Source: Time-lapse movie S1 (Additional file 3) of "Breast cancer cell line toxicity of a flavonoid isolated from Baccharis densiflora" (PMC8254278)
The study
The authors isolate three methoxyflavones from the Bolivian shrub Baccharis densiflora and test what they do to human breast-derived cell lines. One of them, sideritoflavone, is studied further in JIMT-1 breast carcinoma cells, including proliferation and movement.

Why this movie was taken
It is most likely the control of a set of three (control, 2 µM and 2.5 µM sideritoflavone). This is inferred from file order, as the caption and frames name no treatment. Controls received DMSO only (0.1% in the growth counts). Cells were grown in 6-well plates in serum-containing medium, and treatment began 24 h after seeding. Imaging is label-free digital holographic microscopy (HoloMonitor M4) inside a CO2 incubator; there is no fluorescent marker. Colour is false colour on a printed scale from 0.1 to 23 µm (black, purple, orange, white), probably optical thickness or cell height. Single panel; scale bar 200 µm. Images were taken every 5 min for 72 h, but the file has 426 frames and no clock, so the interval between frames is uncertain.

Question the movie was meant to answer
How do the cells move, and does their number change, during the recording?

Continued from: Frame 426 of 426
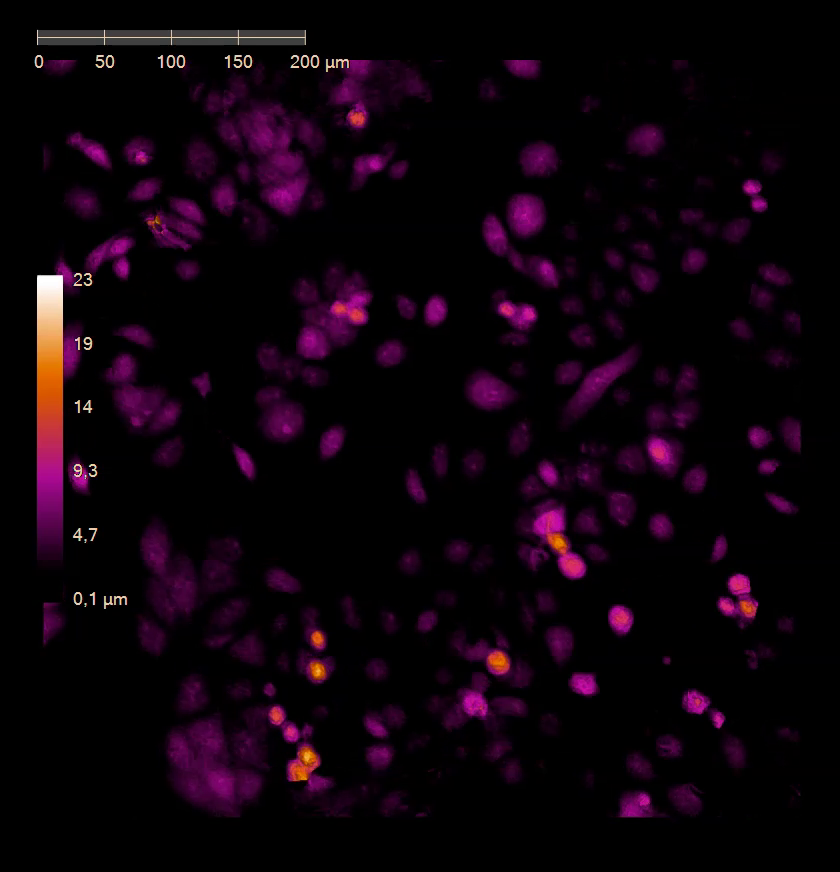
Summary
JIMT-1 carcinoma cells in this probable DMSO control cycle between a flatter, adherent state and brief mitotic rounding. A spread cell gathers into a thick body, cleaves, and its daughters thin as they probably rebuild adhesions. At frame 1 about 40–45 mostly compact cells or fragments lie sparsely. Divisions are visible by frame 55 and raise the count to roughly 100 by 206, 170 by 331 and 210–225 by 426. Isolated cells keep a typical footprint of about 20 µm across but read about a third thinner by the end. Divisions outpacing growth may contribute, but baseline drift also lowers the signal, clearly at upper right after about frame 418.

Mitoses recur in local waves, notably around frames 257, 308 and 413–417. Rounding to cleavage usually takes about 5–10 frames, while some lower-left cells stay round far longer and at least one then flattens without dividing. Groups form both from sisters and by meeting, then loosen, so contacts are reversible. Death is rare: the clearest candidate is a lower-right cell that breaks up around frames 372–383. The companion films have 432 and 433 frames, so 72 h at about 10 min per frame is likely.

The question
The movie answers both parts, with limits. Cell number rises about fivefold, and divisions followed directly establish proliferation as a major cause. Doubling takes about 190 frames overall, or roughly 31 h at 10 min per frame. Growth may slow somewhat after frame 310, but overlap, edge traffic and baseline drift make that uncertain, and mitoses continue to the end.

Most cells move little and without a shared direction: isolated cells step a median of about 2–2.5 µm per frame, measurement jitter included, or at most about 12–15 µm/h at that interval. A few move much faster. A rounded lower-left cell with a ragged tail covers about 640 µm between frames 121 and 156 but ends only about 115 µm away, and late cells run 85–110 µm in nine frames before 411, one later reversing. This movie alone cannot show any effect of sideritoflavone; the two companion films end visibly sparser, which supports reading this one as the control.

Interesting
1. Giant cells keep dividing, in two lineages: one at lower left and one at right-centre. The upper right-centre sister formed three lobes at frame 278, was single by 281 with nearly unchanged optical volume, yet divided into two large, separate daughters by 402. It could be a polyploid cell escaping arrest. I am confident of the later division and fairly confident of the failure. Histone and tubulin reporters, with lineage tracking and DNA measurement, would test this.

2. Sisters often divide nearly together. Two left-central sisters born at frame 59 divide at 172 and 178; another pair born at 51 divides near 193–195; the right-centre giants, born by 97, round at 266 and 269. Cycles differ between families, from about 115 to 180 frames, more than within them, fitting inherited timing as in other human cancer cells (PMC7018508). The pedigrees are clear, but three families and a possible local cue limit the conclusion. Full lineage trees with a FUCCI reporter could compare sisters with unrelated neighbours against chance.

3. Some daughters recoil apart, joined by a thin strand, then draw back together; one pair goes from about 26 µm at frame 229 to 12 µm by 235. Bridge tension or renewed adhesion could pull them. The movement is clear; the cause is a guess. Midbody and membrane markers, laser cutting of the bridge, and E-cadherin blocking could separate these causes.

